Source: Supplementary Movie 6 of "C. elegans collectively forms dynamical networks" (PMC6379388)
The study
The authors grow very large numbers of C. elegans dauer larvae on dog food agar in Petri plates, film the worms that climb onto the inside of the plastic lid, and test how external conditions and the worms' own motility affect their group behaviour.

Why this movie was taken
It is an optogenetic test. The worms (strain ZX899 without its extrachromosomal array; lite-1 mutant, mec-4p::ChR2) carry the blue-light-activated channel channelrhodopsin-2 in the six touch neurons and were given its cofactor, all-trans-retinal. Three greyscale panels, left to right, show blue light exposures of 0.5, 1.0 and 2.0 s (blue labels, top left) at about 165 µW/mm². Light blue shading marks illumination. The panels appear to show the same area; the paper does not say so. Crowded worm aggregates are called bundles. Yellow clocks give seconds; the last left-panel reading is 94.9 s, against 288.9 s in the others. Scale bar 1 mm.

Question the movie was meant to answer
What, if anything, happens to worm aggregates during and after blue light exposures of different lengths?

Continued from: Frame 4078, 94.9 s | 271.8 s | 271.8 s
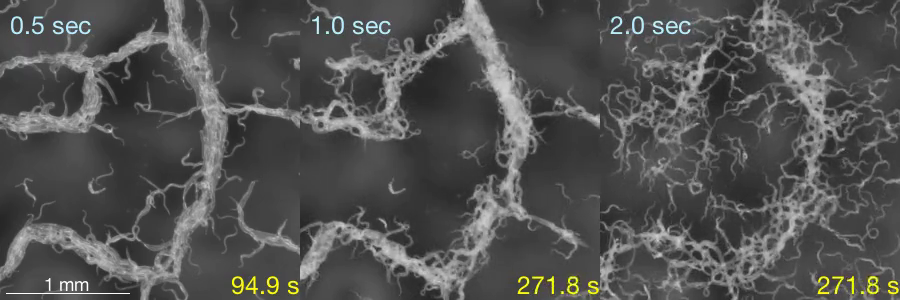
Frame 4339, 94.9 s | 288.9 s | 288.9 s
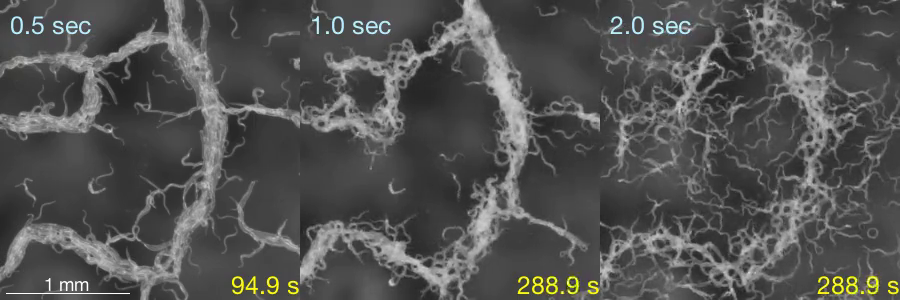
The aggregate given 2.0 s of light ends as a mesh, still without parallel packing about 279 s after its touch neurons lost their drive. The side-by-side worms in the gap splay by about 280 s and string out toward the lower trunk, so my suggestion that their longer contacts would hold better is weakened. The cluster below the left tangle likewise opens into a few crossing worms. By about 286 s other worms form a slender line from near the landmark ring to the lower trunk, while a small patch of the upper trunk gathers again.

In the 1.0 s trial, the upper trunk stays compact while the neck below it thins, the right-hand strand frays and the left branch remains looped.

Brief touch-neuron drive is therefore followed by loosening that outlasts channel current by minutes, probably through continued motility disrupting alignment. Longer light goes with greater dispersal, but unequal baselines, possible earlier exposures, no unlit control and the short 0.5 s recording leave the dose effect unproven.

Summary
Dauer larvae form cords that probably cohere through water-film capillarity along parallel bodies, while undulation keeps adding and removing worms at the edges. Light starting near 7.5 s should depolarize the touch neurons and provoke reversals or turns. No bundle broke up during illumination, but in the 2.0 s trial the margins were already loosening at 9.6 s. Worms then moved more in every trial: body patterns changed about 1.4, 2 and 2 times as fast as before 0.5, 1.0 and 2.0 s of light. This excess ended by about 50 s after 0.5 s of light, had largely faded by about 70 s after 1.0 s, and lasted to the end after 2.0 s.

The 0.5 s aggregate kept its main cords and reworked its side strands until its recording froze at 94.9 s. In the 1.0 s trial, free worms rose from about 12 to 20, then fell to about 8 by 255–289 s: scattered worms largely returned, although margins became more looped. The 2.0 s aggregate regathered only locally and temporarily; its compact core shrank by about 60% and worms came to cover about a fifth of the central gap.

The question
The movie answers largely. After 0.5 s of light the bundles persist; after 1.0 s some worms leave temporarily and return; after 2.0 s the aggregate disperses into a mesh without recovering by 288.9 s.

A companion no-retinal movie supports a channelrhodopsin cause: one aggregate given all three exposures within about 70 s kept its bundles, with only a few seconds of extra change after each flash. Dose is less certain. The trials look sequential: the 0.5 s end resembles the 1.0 s start, and the 1.0 s end matches the 2.0 s start closely, loops included. Accumulated activation could thus add to exposure length. No unlit retinal-fed aggregate is shown here, and the 0.5 s recording is short.

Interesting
1. Dispersal greatly outlasts the light. Taps cause dose-dependent arousal for up to two minutes in single worms, and this needs FLP-20 peptide from the touch neurons (PMC6162336). Similar arousal might rouse inactive worms here, but worms disturbing one another could also prolong it. I am confident of the delay, not of the cause. In a companion movie, bundles given about 30 s of weaker light collapsed and then rebuilt a different network, so dispersal need not be permanent. Compare isolated and bundled worms after one flash, with and without flp-20.

2. Looped bodies multiply at the 1.0 s bundle margins by 288.9 s, and a nearly identical state begins the 2.0 s trial. Curling may reduce shared contact length and prime bundles for dispersal. I am fairly sure of the posture change, less so of its role. Track curvature and detachment, randomizing exposure order and allowing full recovery.

3. Worms repeatedly clustered around the motionless landmark worm in the 2.0 s trial: a ring from about 181 s became a clump near 205–225 s and a ring again until at least 286 s. An inactive body might anchor water-film contacts. Confidence is low, as the whole gap was filling and chance crowding could suffice. Add immobilized worms or worm-sized fibres and measure contact lifetimes.

